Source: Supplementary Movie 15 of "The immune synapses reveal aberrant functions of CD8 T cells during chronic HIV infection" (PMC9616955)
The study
The authors place human CD8 T cells, purified from the blood of people with or without HIV, on a glass-supported flat lipid bilayer that mimics a target cell. The bilayer carries anti-CD3 antibody (binds the T-cell receptor complex) and ICAM-1 (binds the integrin LFA-1). They film the contact area and the release of granules there.

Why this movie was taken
It shows one cell as an example of one of four contact types the authors define. Single overlay panel: anti-CD3 antibody is green and anti-CD107a Fab is red, both by TIRF; ICAM-1 is blue, by wide-field fluorescence. The Fab is in the solution and marks CD107a exposed at the cell surface when granules fuse. Imaging was at one frame per minute, for 30 min according to the methods; this file has 24 frames. No clock or scale bar is visible in the two frames checked. The donor's HIV status and the CD8 subset are not stated in the available text.

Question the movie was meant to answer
Where and when does CD107a signal appear at the contact, relative to anti-CD3 and ICAM-1?

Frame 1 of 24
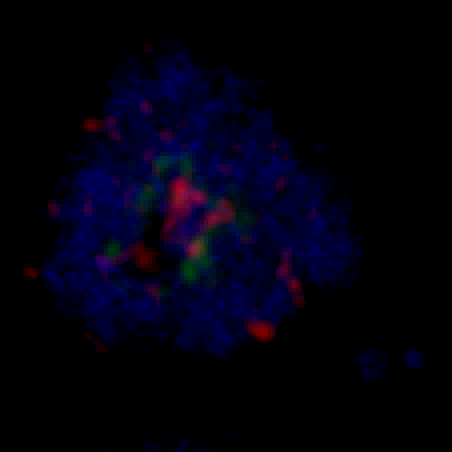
This CD8 T cell has already spread on the bilayer and has probably begun to degranulate. LFA-1 on the cell captures mobile ICAM-1, so the broad, lobed ICAM-1 accumulation outlines its adhesive contact. Anti-CD3 engages the T-cell receptor complex; in well-studied synapses, actin flow carries receptor clusters inward while ICAM-1 forms a surrounding ring, and the centrosome docks beneath the contact to deliver lytic granules. CD107a (LAMP-1) lines the granule membrane, so the soluble Fab can reach it only once fusion puts it on the cell surface. The experiment asks whether release is focused in a central domain sealed by adhesion or scattered across the contact.

Here the receptor has not gathered into one compact centre: anti-CD3 forms dim, separate clusters in a broken arc around the middle. The strongest CD107a patches lie mostly inside that arc, overlapping anti-CD3 at only one spot, and a small gap in ICAM-1 lies beside them. Smaller CD107a spots dot the adhesive zone and its edge. Because the signal is present from the first frame, its onset is missed; some spots, especially at the edge, could be CD107a exposed earlier or Fab stuck to debris, rather than fresh fusion.

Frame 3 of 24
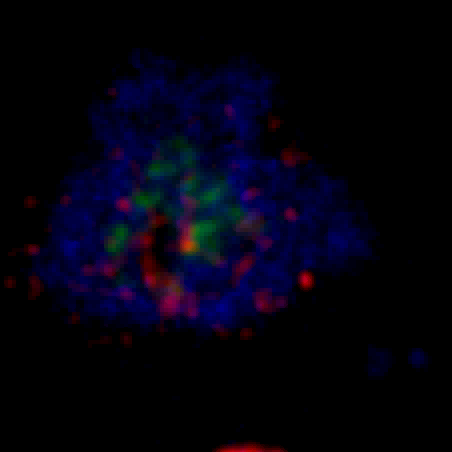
Over about two minutes the T cell exposes more CD107a and engages more receptor, without drawing either into one centre. CD107a in the contact rises by about 40%, mostly within the first minute, and its density in the ICAM-1-poor gap nearly triples. Anti-CD3 signal doubles over the same interval, as clusters become brighter and more numerous across the middle of the contact but stay separate; inward transport has probably not outpaced the formation of new clusters, or is weakly organised. The ICAM-1 zone stays broad while its lobes change shape, showing that the adhesive edge is still active.

The exposed CD107a also moves quickly. The large central patch breaks up, first into several spots on the anti-CD3 clusters and then to one bright overlapping spot, while signal lines the gap and extends toward the nearby cell edge. The net rise makes new fusion the likeliest source, although one-minute sampling cannot separate it from CD107a spreading in the membrane, and closer contact could add a little. The large edge patch seen at the start was gone a minute later, which argues against debris fixed to the bilayer there. More than half of the signal still lies in the adhesive zone, so release looks dispersed, but the gap is the most densely labelled site.

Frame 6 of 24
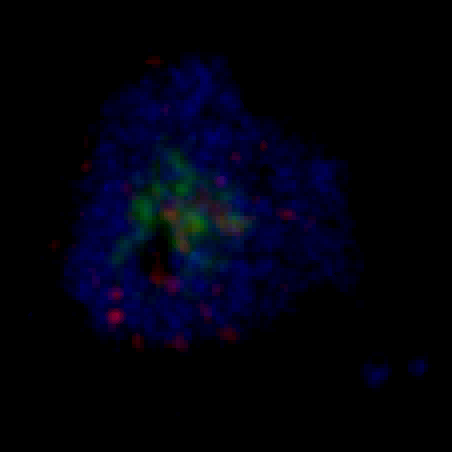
The T cell now keeps a persistent ICAM-1-poor gap beside its engaged receptors, resembling the secretory domain next to the receptor-rich centre in other killer-cell synapses. Anti-CD3 clusters link into an arch bordering the gap and then gather more densely on one flank, so receptor is being partly consolidated, probably by actin flow, but still not into one compact centre.

CD107a exposure remains associated with the gap while its position changes each minute: it fills the lower gap, then forms a band along the lower margin reaching the receptor arch, and finally fades to a small remnant. This recurrence strengthens the case for a favoured release site, though membrane spreading could also move the signal. Several dimmer patches now overlap anti-CD3, and scattered spots persist toward the edge, so release is not shown to be confined to the gap. The overall decline suggests that removal, probably endocytosis beyond TIRF reach, now outpaces new exposure; bleaching could contribute. The adhesive lobes meanwhile keep remodelling.

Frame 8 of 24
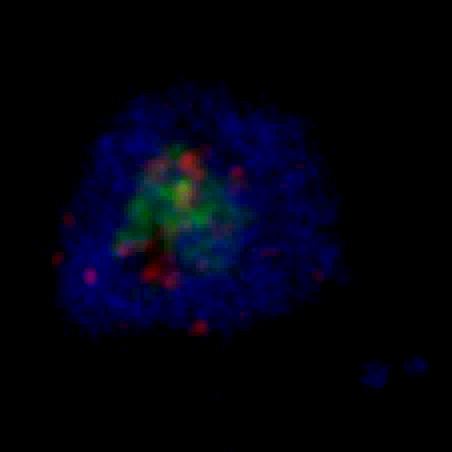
The T cell exposes CD107a again, this time within its receptor-rich zone as well as at the gap. After a minute with only a thin remnant at the gap's lower margin, CD107a brightens there and rises along it. Strong patches also appear at the far end of the anti-CD3 arch, and one deeper patch clearly overlaps anti-CD3. This recovery means that the decline noted at frame 6 was temporary and not mainly bleaching. A fresh round of granule fusion is the likeliest source, although patches carried inward by actin flow, or recycling of Fab-labelled CD107a, could contribute. The gap is therefore a recurrent site, but not the only one.

Several patches that appeared at one cell edge after a minute were gone from there by the next, so peripheral signal remains short-lived. Meanwhile anti-CD3 clusters become brighter and more continuous around the gap, and the adhesive contact rounds up as one lobe retracts and a neighbouring notch fills. Receptor consolidation and adhesion are thus progressing, without confining CD107a to one domain.

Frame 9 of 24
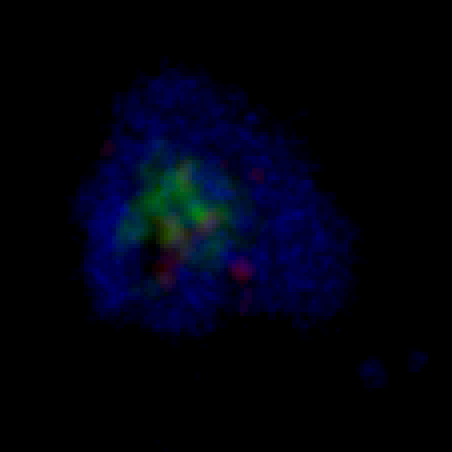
The T cell clears much of its newly exposed CD107a within a minute while keeping its receptors engaged. The strong patches at the far end of the anti-CD3 arch are gone and those at the gap have dimmed. Because anti-CD3 stays comparably bright, loss of contact or focus is an unlikely cause; endocytosis beyond TIRF reach or dispersal in the membrane is more likely. Much of the remaining signal overlaps or borders anti-CD3, including a patch where the arch meets the gap. CD107a may have been carried there or exposed locally; one-minute sampling cannot tell.

The brightest patch now lies outside the receptor zone, within the ICAM-1 contact near a newly formed notch, so exposure is still not confined to the centre. The adhesive edge extends one lobe, withdraws along one flank and opens this notch, so the rounding noted at frame 8 was temporary. The ICAM-1-poor gap persists through this remodelling, suggesting it is actively maintained, probably by local cytoskeletal organisation.

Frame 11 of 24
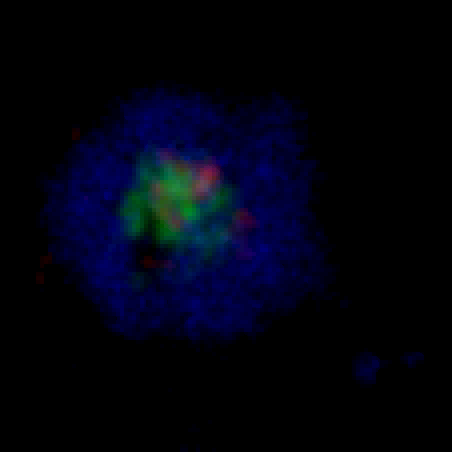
The T cell exposes CD107a in another broad pulse, then loses most of the peripheral signal within a minute while gaining it in the receptor zone. At the height of the pulse, CD107a lines the gap, dots the adhesive zone on the gap side, and borders or overlaps anti-CD3. Simultaneous appearance at so many sites suggests several granules fusing, or Fab-labelled endosomes returning to the surface. A minute later the adhesive zone has lost about two thirds of its CD107a and the gap holds only a remnant, but CD107a within the anti-CD3 zone has nearly doubled, as a bright patch on the flank away from the gap and a curved band through the middle. Either new fusion now favours the receptor zone, or exposed membrane has been carried inward from the periphery; one-minute sampling cannot separate these. Softer focus after the pulse may hide small spots, but would not create this gain.

Anti-CD3 clusters coalesce into a denser, still uneven cluster, although that focus may exaggerate the merging. Adhesion spreads on the gap side while the opposite lobe withdraws and the notch fills, so a broad, rounder ICAM-1 zone now surrounds the receptors. The synapse is becoming more concentric and, for this minute, so is its CD107a.

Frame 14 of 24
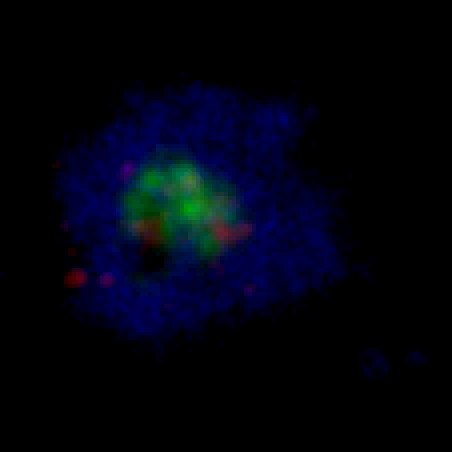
The T cell now holds most of its CD107a within and along its receptor zone, but the active site keeps changing. A large patch first builds on the flank away from the gap, joined to a dimmer band through the anti-CD3 zone. A minute later, CD107a is concentrated on a bright anti-CD3 cluster, while another patch appears farther along that flank. The signal then moves to this second site, leaving the cluster, and a separate patch appears where the receptor zone meets the gap, which had been almost empty for two minutes. Inward actin flow could carry exposed CD107a onto the receptors, but local fusion followed by endocytosis fits equally well.

Anti-CD3 strengthens by nearly half, mainly along the far flank, rebuilding a broad arch of clusters around the persistent gap, so consolidation is not progressing steadily toward one centre. Adhesion withdraws on the gap side and extends on the opposite side, making the rounder outline temporary. Changing CD107a spots lie beyond or near the withdrawn edge; those outside ICAM-1 may mark loosely attached membrane or shed material, so they are weak evidence of peripheral fusion.

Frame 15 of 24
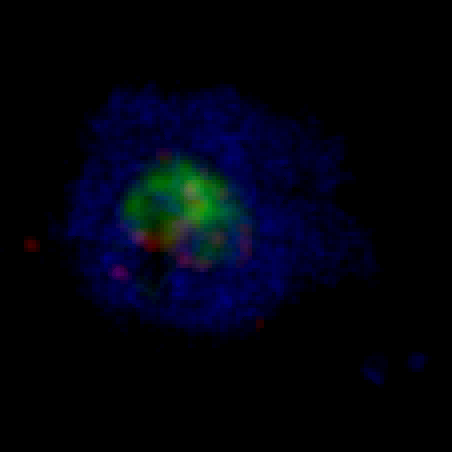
The T cell keeps exposed CD107a where its receptor zone meets the gap, while the patch on the far flank breaks up. The gap-side patch has lasted a minute, sharpening along the gap's receptor-facing margin, whereas the far-flank signal is now small spots along the receptor border, some reaching round toward the gap. Dispersal in the membrane with partial endocytosis could produce this, as could new fusion at several sites.

CD107a also overlaps the brightest anti-CD3 cluster more clearly, so the receptor zone itself holds some exposed CD107a, delivered by flow or released locally. The anti-CD3 clusters join into a smoother arch around a small receptor-poor interior, while the cluster nearest the fragmented patch dims; consolidation remains uneven.

The large spot at the withdrawn edge is gone, consistent with loose or shed material, and another lies clear of the ICAM-1 contact. Adhesion meanwhile extends a lobe on the side away from the gap, and the gap persists.

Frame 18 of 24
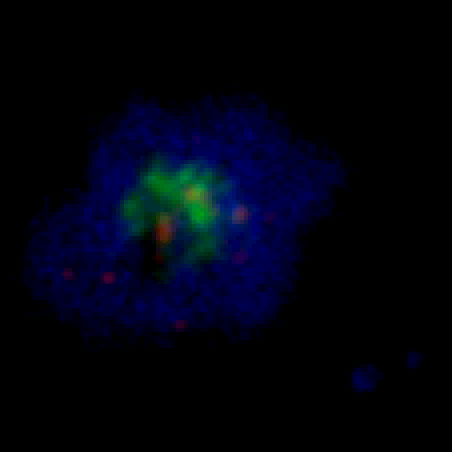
The T cell lets its total CD107a signal fall by about half, while clearing it from the gap margin and then exposing it there again. The gap-side patch disappears within a minute, while CD107a lies within the arch and on its far flank. Dim spots then line the gap's receptor-facing side, and a compact patch forms where the gap enters the arch. Local granule fusion probably supplies it, though those spots could have merged or labelled endosomes could have returned. Removal outpaces new exposure overall, as anti-CD3 falls by only about a tenth.

CD107a overlap with the brightest anti-CD3 cluster persists more steadily, at first three to five times denser there than in the receptor zone as a whole. This suggests retention there, perhaps in slowly cleared membrane or near-surface endosomes. Anti-CD3 briefly concentrates into this cluster, then again appears as separate clusters around the arch; softer focus may have exaggerated the merging.

Adhesion pushes a large lobe out on the gap side, leaves a notch beside it and withdraws on the opposite flank. Small CD107a spots lie within this lobe and elsewhere in the ICAM-1 zone, so exposure remains multifocal despite the recurrent gap site.

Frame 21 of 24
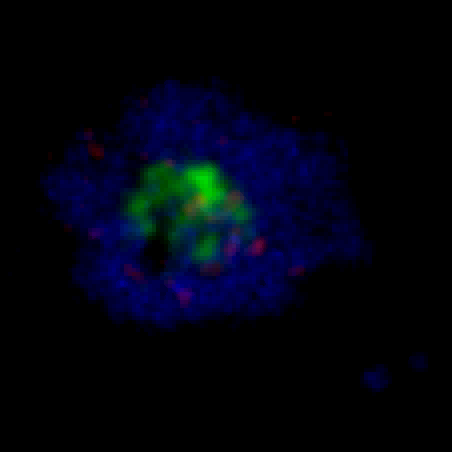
The T cell releases CD107a into the gap again, while its dominant receptor cluster pushes out ICAM-1 and loses the CD107a that overlapped it. The patch at the arch entrance first shrinks to a small spot. CD107a then fills the ICAM-1-poor gap and extends into its adhesive margin. A companion film of this cell holds one more time point just before this filling, with only small spots at the gap, so the pulse arose quickly. By the next frame the gap is almost empty, with spots in the surrounding ICAM-1 zone. Granule fusion followed by membrane spreading and partial endocytosis fits this well, though the outer spots could be separate fusions and recycled membrane could supply the pulse.

The brightest anti-CD3 cluster strengthens by about half or more while the others stay separate around the arch. ICAM-1 beneath it drops from over half to about a fifth of the level in the adhesive zone, so receptor and integrin are segregating locally, as they do on a larger scale in a bull's-eye synapse. CD107a now lies along this cluster's inner margin rather than in its core, and recurs along the far flank.

Adhesion withdraws its gap-side lobe and extends on the far side. A bright CD107a spot well outside the contact is gone by the next frame, again suggesting loose or shed material.

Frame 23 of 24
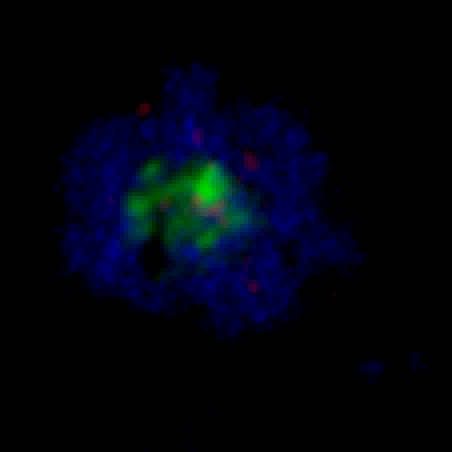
The T cell now clears CD107a from most of its contact but holds it beside its most engaged receptors. No new pulse fills the gap, which stays almost empty; only faint spots appear at its receptor-facing margin and then at the arch entrance. Fusion there therefore looks intermittent, although a brief event between frames could be missed.

Along the inner side of the brightest anti-CD3 cluster, CD107a persists as a patch and neighbouring spots, then dims into a short band reaching toward the far flank. This strengthens the case for retention or repeated local delivery, with slow endocytosis or inward flow as possible causes. In contrast, two bright spots in the adhesive zone just outside the arch appear and largely fade within a minute.

The brightest receptor cluster stays dominant, and faint anti-CD3 extends along the gap without closing it. Adhesion pushes out a narrow protrusion and fills one flank while another withdraws. A small new ICAM-1-poor hole lacks CD107a, so low adhesion alone does not mark a release site.

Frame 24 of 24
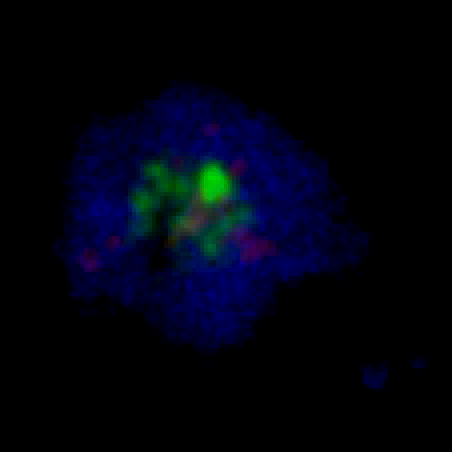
The T cell ends the movie still exposing CD107a at several sites, so the clearing at frame 23 was only a lull. CD107a in the contact nearly doubles within a minute, though as broad, dim patches. A large one appears in the ICAM-1 zone just outside the receptors' far flank, and smaller spots appear in the adhesive zone beyond the gap. Fresh fusion is the likeliest source, though labelled endosomes could be returning. The CD107a beside the brightest anti-CD3 cluster now forms a diagonal band reaching the gap's receptor-facing margin, suggesting membrane spreading or local release between the two recurrent sites.

That anti-CD3 cluster becomes more compact while links to its neighbours weaken. Both ICAM-1 and CD107a are nearly absent from its core, so the cell is segregating receptor from integrin locally without building one centre. ICAM-1 fills the outer part of the gap, but the gap persists; the small hole closes within a minute. Notches beside the narrow protrusion also fill. Overall, this cell sustains an adhesive contact with repeated, multifocal CD107a exposure that has become sparser and shifted from the adhesive zone toward the receptor zone, with intermittent visits to the gap.

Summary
CD8 T cells kill by binding a target through LFA-1, engaging their receptors and fusing lytic granules at the contact; fusion exposes CD107a to the Fab. Counting one frame per minute from frame 1, this cell was already spread with CD107a exposed at 0 min, so onset was missed; cells in sister films settled for 2 min before imaging. A companion film of this cell has an extra time point between frames 19 and 20, so later times probably run at least one minute late on this count. The cell kept a broad ICAM-1 contact throughout while lobes extended and withdrew. Anti-CD3 clusters multiplied by 1–2 min, formed an arch beside a stationary ICAM-1-poor gap by about 5 min, and stayed separate. From frame 21 one cluster dominated and excluded ICAM-1 locally, but no single compact centre formed.

CD107a in the contact was highest at 1–2 min, fell by more than half by 5 min, and rebounded at 7 and 9 min. From frame 17 it averaged about a fifth of its peak, with smaller rebounds. As it fell, it shifted from the adhesive zone toward the receptor zone. Repeated granule fusion followed by spreading and endocytosis probably explains this, though Fab-labelled membrane could also recycle and bleaching could add to the long decline.

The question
The movie answers this partly. In the first five frames more than half of the CD107a lay scattered in the ICAM-1 zone, although its density was highest in or near the gap and receptors. From frame 8 to 18, about 40–75% lay within the anti-CD3 zone, roughly 15% of the contact; later frames varied from about a third to two thirds. The gap held CD107a in most of frames 1–10, then only intermittently (frames 14, 15, 18, 20). Within the receptor zone CD107a did not generally follow individual anti-CD3 clusters. The exception was the brightest cluster, clearly overlapped at frames 13 and 15–18 but nearly free of CD107a in its core by frames 21 and 24. Exposure is therefore multifocal, becoming sparser and more receptor-associated. In the authors' mature-synapse example, by contrast, CD107a sits mainly in one central anti-CD3 disc. Onset cannot be timed, and one-minute sampling cannot separate fusion from membrane movement, endocytosis or recycling. One cell also cannot show how common this pattern is.

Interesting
First, the ICAM-1-poor gap stays in one place, drifting less than a tenth of the contact width, while the adhesive edge remodels and CD107a repeatedly visits it. In other killer T cells, release occurs beside the receptor centre and in areas of low actin density near the docked centrosome (PMC4448150). The gap may be such a domain. I am fairly sure of its persistence, but unsure of its cause. Imaging actin, centrosome and granules together, then perturbing actin, would test this.

Second, CD107a comes and goes in pulses on a falling baseline. The cell may release granules in rounds and run down its ready supply, or cycle labelled CD107a through endosomes. The fluctuation and decline are clear; their source is not. Fast TIRF with a pH-sensitive granule reporter, plus acute inhibition of endocytosis, would separate these.

Third, one anti-CD3 cluster becomes dominant late as ICAM-1 beneath it falls to about a fifth of the surrounding level, and the CD107a that had overlapped it moves to its margin. Dense receptor may exclude both integrin and granule membrane, or the cell may sort them by flow. The segregation from ICAM-1 is clear; the exclusion of CD107a is less certain, because little CD107a remained by then. Two-colour single-particle tracking, with and without actin or myosin inhibition, would test this across many cells.

